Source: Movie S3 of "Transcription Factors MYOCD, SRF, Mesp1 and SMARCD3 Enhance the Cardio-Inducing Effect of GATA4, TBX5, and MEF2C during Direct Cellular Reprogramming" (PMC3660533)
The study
The authors express combinations of cardiac transcription factors in cultured mouse embryonic fibroblasts (MEFs), using doxycycline-inducible lentiviruses, and test whether the cells acquire cardiomyocyte-like features.

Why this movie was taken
It is part of the calcium imaging of transduced cells. MEFs carry M2rtTA (needed for induction) and constitutively express the calcium sensor GCaMP3 (brighter when cytoplasmic calcium rises). This group received GATA4, TBX5 and MEF2C plus Mesp1 and SMARCD3; factors were induced for about 7 days. The caption also prints a second combination (with MYOCD and SRF), apparently by mistake. Fluorescence microscope with camera, single view. The file starts in greyscale and ends with the same field in a colour lookup table for signal intensity (dark blue lowest, bright red highest); the switch is probably at 0:51 of playback. Colours are not separate markers; pale pixels inside red are not explained. No clock or scale bar is visible in the supplied frames; frame interval and scale are not stated.

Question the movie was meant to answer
Does GCaMP3 signal change over time in these cells, and if so, in which cells, where and with what timing?

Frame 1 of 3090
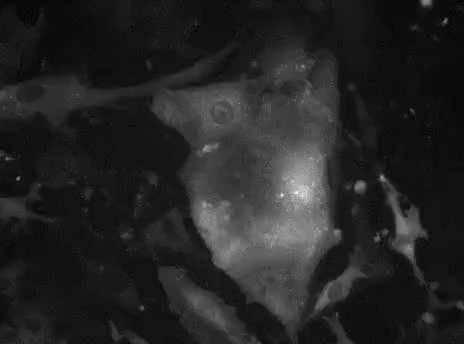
These are mouse embryonic fibroblasts about a week into forced expression of cardiac regulators: GATA4, TBX5 and MEF2C, plus Mesp1 and the chromatin-remodelling subunit SMARCD3. They also carry GCaMP3, a calmodulin-based sensor that brightens when it binds cytoplasmic calcium. Resting cells keep that calcium low by pumping it into the endoplasmic reticulum and out across the plasma membrane. In cardiomyocytes, depolarisation opens L-type channels, ryanodine receptors amplify the entry, and SERCA and Na/Ca exchange clear it, giving brief, repeated, cell-wide transients. Fibroblasts can also signal with calcium, typically through slower IP3-driven release, so timing and spread will matter more than activity alone.

At the start, a broad, flattened sheet, either one very large cell or several tightly apposed cells, carries more signal than most of the slender, fibroblast-like neighbours. Rounded, dimmer profiles in its upper part and in the elongated cell beside it are probably nuclei, from which GCaMP3 is usually largely excluded. The sheet is brightest along one flank, where local calcium may be high, but thicker cytoplasm, more sensor or fluorescent debris could look the same. One frame cannot separate these, nor show whether any cell is cycling calcium; only change against each cell's own baseline can.

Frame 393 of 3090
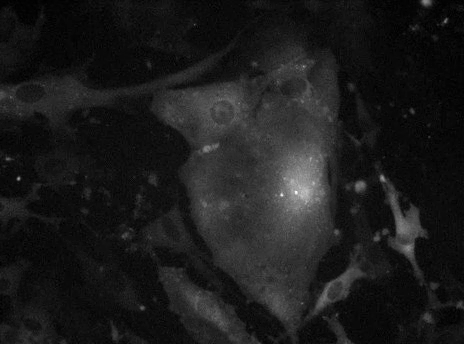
Calcium in the broad sheet rises region by region, from more than one starting point. As the lower band raised at the start fell, the flank opposite the brightest one rose. Almost at once a patch at the upper lobe's border and the tip of the lobe's arm lit separately, on either side of a dark nucleus that stayed out. Both spread into the lobe, whose signal met the opposite flank's across the centre, then ran down into the brightest flank and stopped around its resting core. By now the sheet is back to a low, fairly even level.

Inside each region the moving front suggests a wave, probably calcium released from the ER through IP3 or ryanodine receptors triggering release nearby, then cleared by SERCA and membrane pumps. The patch and arm lit with dim tissue between them, so one continuous wave cannot explain everything. A mature cardiomyocyte would normally rise almost synchronously.

The corner around the clear round nucleus fired too, more slowly, from its far end past the nucleus into a thin process; it is probably a separate cell. The brightest flank stays bright at rest, so thickness or extra sensor probably explains much of its baseline. One slender fibroblast away from the sheet more than doubled its signal, first at its end farther from the sheet; most other neighbours show no clear transient.

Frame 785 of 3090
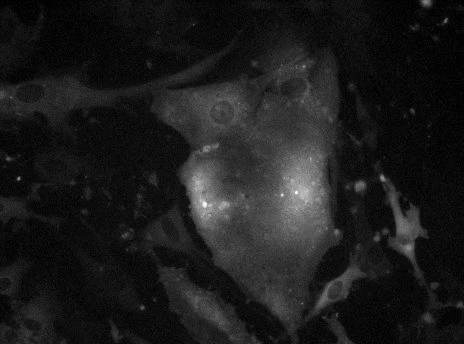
A new calcium wave starts at the sheet's tapered lower tip after a quiet pause and climbs through the lower body behind a distinct front. The tip is already dimming as the bright flank rises, but only below that flank's resting core: the wave stops there, and the flank above the core and the upper lobe stay out. Now the opposite flank is close to its brightest, the bright flank is fading toward its usual level, and the centre between them has stayed comparatively dim.

A band that stays strong far from its origin and recovers behind fits regenerative release better than diffusion from the tip: calcium probably triggers IP3 or ryanodine receptors ahead, while SERCA and membrane pumps clear the rear. The unbroken passage suggests continuous cytoplasm through the lower body. The stop at the core may mark a cell border or a poorly excitable zone. The dim centre may be thinner, hold less sensor or release less calcium.

The initial raised lower band may have been an earlier wave on this route, making this a repeat. The corner around the clear nucleus shows no rise yet. A dim cell well beyond the opposite flank has roughly doubled its signal and is still raised, while most slender neighbours stay steady. Such slow spread is unlike a mature cardiomyocyte's synchronous transient.

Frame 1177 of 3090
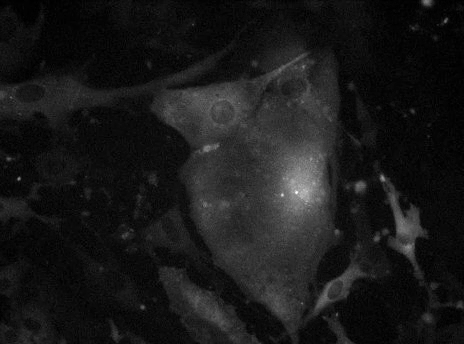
The upper lobe fires its own calcium wave while the lower one dies out. As the flank opposite the brightest one shifts its signal upward and then clears, a small patch lights at the lobe's upper border, beside the dark nucleus. The arm soon lights from its own tip, the two fill the lobe, then the wave runs down into the bright flank as the lobe dims behind it.

The fading flank's wave enters the centre weakly but dies there before the patch lights, with quiet tissue between, so the lobe probably has its own initiation site. In the first episode patch and opposite flank rose together; now the patch lags, so the two look loosely timed rather than locked. The descending wave ends around the resting core, short of the lower tissue that had just carried the tip wave. Each wave stops on its own side, which favours a cell border or poorly excitable zone over refractory channels there.

The corner around the clear nucleus starts at its far end while the lobe is bright, and signal moves weakly past the nucleus; its thin process brightens last. That repeats its earlier direction and suggests a separate cell with its own site, perhaps triggered by released ATP or not at all. Away from the sheet, a partly cropped neighbour also fires strongly and recovers, while the dim cell raised earlier returns to rest.

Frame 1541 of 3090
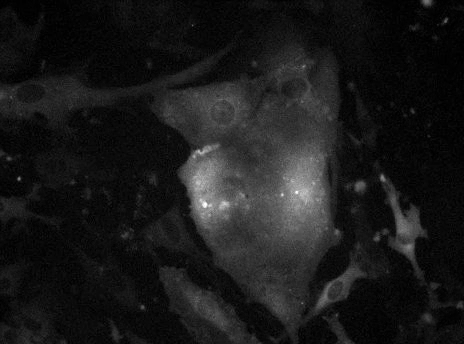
The broad sheet fires another calcium wave from its lower tip, so this site is recurrently active. After a quiet spell the extreme tip lights first, the lower body fills behind an advancing front, and the tip then clears as the front climbs and divides around the dim centre. The brightest flank rises below its resting core and is already fading, while the opposite flank peaks up to its shoulder. That stage recurs about 720 frames after the last one, and the initial lower band fits an earlier cycle by a similar gap.

A repeated origin and route suggest a local pacemaker where ER stores refill until IP3 or ryanodine receptors fire again. A trigger arriving from a cell beyond the tip is also possible. The wave stops at the same level in the brightest flank as the previous tip wave did, although its rise there is about a third weaker. A fixed stopping place fits a cell border or structural barrier better than a passing refractory state.

The upper lobe has not fired, and the corner cell is only finishing its slow fade. The thin process has dimmed along with it, which fits the end of that cell's own wave.

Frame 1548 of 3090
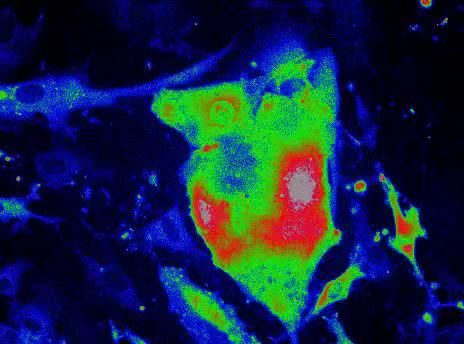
The sheet again holds a calcium wave in its lower body, but the switch to the intensity map brings a different moment, so this isn't a seven-frame advance. High signal spans the lower parts of both flanks, where the wave had largely passed in the last grey frames. The map begins almost exactly halfway through the file and shows the same scene as its opening, suggesting a replay from the start.

The pattern fits the known route: the tip is lower than the band ahead of it, the opposite flank is raised at its lower end, and the centre and upper lobe are not strongly active. Local release, probably through IP3 or ryanodine receptors, would keep calcium this regional. The brightest flank's resting core is still the highest signal in the sheet, so the core does not depend on the wave; thickness or extra sensor remains the likelier reason for its resting brightness. Steady signal in the slender neighbours likewise shows that a high map level alone does not mean a transient. Two nearly identical map frames give no direction yet.

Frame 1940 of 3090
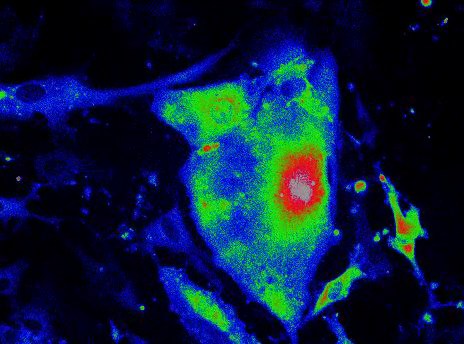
The sheet runs through a full calcium cycle and returns to rest. The lower band clears as the opposite flank, the lobe's border patch and the tip of its arm rise separately, with weaker signal between them. The lobe fills and then dims while the brightest flank surges. This matches the first episode stage by stage, so the map replays it and should not count as another cycle.

The centre rises strongly here, as the fronts from the opposite flank and the lobe meet across it, so it isn't silent. Calcium probably crosses it by regenerative release in this episode.

The corner around the clear nucleus starts early, at its far end, at nearly the same time as the lobe patch. Its signal then creeps past the nucleus, so the nuclear end and thin process peak last, as the brightest flank recedes. That path suits a separate cell with its own starting site better than one triggered late through its border with the lobe.

The brightest flank keeps a compact high core after everything else clears: thicker cytoplasm or extra sensor remains the likelier explanation there, though sustained local calcium is possible. Most slender neighbours stay level, but one dim fibroblast away from the sheet brightens and fades during this stretch.

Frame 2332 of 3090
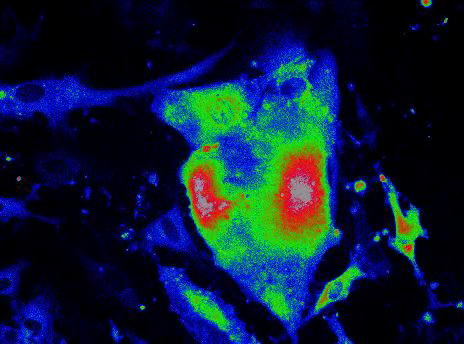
The sheet sends a calcium wave up from its lower tip again, but the order and spacing match the first tip wave in the original recording, so this is its replay rather than another cycle. The tip lights, the lower body fills behind a sharp front spanning its full width, and the tip then recovers to rest while both flanks are still active. The brightest flank peaks first, and the opposite flank peaks higher up as it fades.

The map refines the centre's role: its lower part rises modestly with the passing wave, while its upper part rises less and later, perhaps through weaker release or thinner cytoplasm. In the brightest flank, the surge lies below the resting core, then shrinks back to it. The core itself barely changes and the flank above it stays out, so a static, locally thick or sensor-rich region sits beside the place where the wave stops. That would suit two cells meeting or overlapping there, though no membrane is visible. A small bleb-like body beside that flank brightens and fades with it, so it may share cytoplasm.

The upper lobe, corner cell and most slender neighbours show no clear transient, while a dim cell well beyond the opposite flank rises slowly and stays up. This again argues against one synchronous trigger.

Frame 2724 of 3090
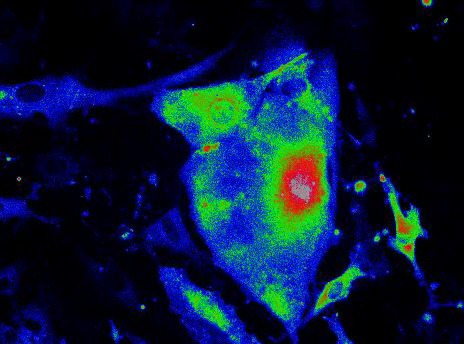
The upper lobe fires its own wave as the tip wave dies out, in the order of the original recording, so this is the replay. The flank opposite the brightest one clears upward; a patch lights at the lobe's border, the arm lights from its own tip, the lobe fills, and the wave descends into the brightest flank. It stops around the resting core without entering the lower body. The tip wave had stopped just below the same core, leaving a strip that neither wave strongly crosses. A cell border or a poorly excitable zone explains both stops; refractory channels left by the tip wave do not readily explain the lobe wave's, since it ends before reaching the tissue that had just fired.

The centre rises modestly, mainly before the patch appears, as the end of the opposite flank's wave. Quiet tissue remains between the two when the patch lights, so no visible calcium link starts the lobe; a diffusible messenger cannot be excluded.

The corner cell starts while the lobe is bright, at its far end, and signal moves toward its nucleus. That weakens direct gap-junction triggering from the lobe; released ATP or independent IP3-driven release fits as well. A partly cropped neighbour at the field's edge also brightens and fades. By the end, the sheet and corner are near rest.

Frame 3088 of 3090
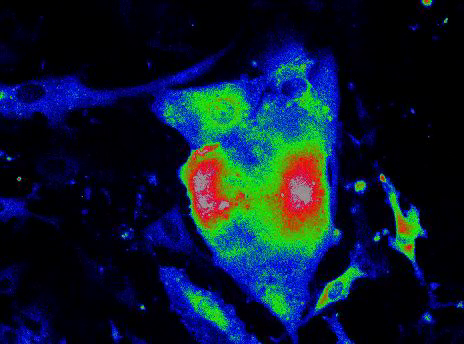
The sheet sends another calcium wave up from its lower tip, the replay of the last wave in the original recording rather than a further cycle. The narrow extreme tip lights first, then the front fills the lower body and splits; the brightest flank peaks below its resting core while the tip recovers to rest, and the opposite flank peaks last, up to its shoulder. The front slows as it crosses the lower body but speeds up again along the opposite flank and stays strong there, whereas simple diffusion should keep slowing and weaken. This favours regenerative ER release, with SERCA and membrane pumps probably clearing the rear, though IP3 and ryanodine receptors cannot be told apart.

The slender neighbour beside the tip stays steady, giving no sign that it triggers the wave; a cell beyond the field still could. The upper lobe and corner cell have not fired, although the opposite flank is at the stage when the lobe patch lit in the first episode. Tip and lobe therefore do not keep a fixed lag.

Without counting replays, the tip fired twice, plus probably once before the start. This is recurrent, regional signalling, unlike a mature cardiomyocyte's synchronous transient; without a control, the factors' contribution remains unknown.

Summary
The broad sheet among these induced fibroblasts repeatedly releases calcium in travelling waves. GCaMP3 rises at each front and recovers behind it, so regenerative ER release, through IP3 or ryanodine receptors, is probably followed by clearance through SERCA and membrane pumps.

At frame 1 the lower band was already raised, probably from an earlier tip wave. It cleared as the opposite flank, the lobe's border patch, its arm and the corner cell's far end all began to rise. The lobe's wave then reached the brightest flank and the corner's crept past its nucleus; rest returned by frame 393 (about 13 s of playback). A new wave left the tapered tip and reached both flanks by frame 785 (26 s). The lobe then fired, its wave stopped in the brightest flank, and the corner followed, by frame 1177 (39 s). The tip fired again by frame 1541 (51 s).

The map segment replays this about 1,543 frames later: frames 1548, 2332 and 3088 correspond to about frames 1, 785 and 1541. Playback times are not biological times.

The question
Largely answered for where and in what order. GCaMP3 changes mainly in the broad sheet and the corner cell. Three cells away from the sheet, a slender fibroblast, a dim cell and a partly cropped one, each fire once at different times; most other slender cells show no clear transient. Waves start at the tip, at the lobe border, at the arm's tip and at the corner's far end. Tip-wave stages recur about every 720 frames, roughly 48 recorded images, since each image is held for 15 frames. The lobe patch repeats after about 840 and the corner after about 900, each seen only twice. Real period and speed are unknown, and the sheet's cell borders are uncertain.

These waves are unlike a mature cardiomyocyte's synchronous transient. In the companion movie of the group given GATA4, TBX5, MEF2C, MYOCD and SRF, one broad cell rises many times nearly in step across its width, beside cells with slow single transients. Neither movie is a control, so the factors' role stays open.

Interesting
First, the tip repeatedly starts waves along nearly the same route. It may be a local pacemaker with sensitive release channels or quickly refilling stores. I am confident of the repeat, less of the cause, since a trigger beyond the field is possible. Longer recordings with IP3-receptor or ryanodine-receptor block, or local uncaging, would test it.

Second, tip waves stop just below the brightest flank's resting core at the same level both times, and lobe waves stop around or above it, one slightly deeper than the other. A border between two cells, perhaps overlapping at the bright core, fits better than refractory channels, because the lobe wave ends before reaching tissue that had just fired. Confidence is moderate, since thick tissue could hide a small rise and a poorly excitable zone is possible. A membrane dye, dye injection on one side and uncaging at varied delays would decide.

Third, the regions do not keep a fixed lag: lobe patch and opposite flank rose together at first, but the patch came roughly 100 frames later next time, with quiet tissue between. The corner cell runs from its far end toward the lobe in both episodes. Separate pacemakers fit, though ATP released between cells could still bias timing; in astrocytes both gap junctions and ATP carry waves between cells [PMC5640625]. Apyrase, purinergic blockers, gap-junction block and lag statistics over many cycles would help.

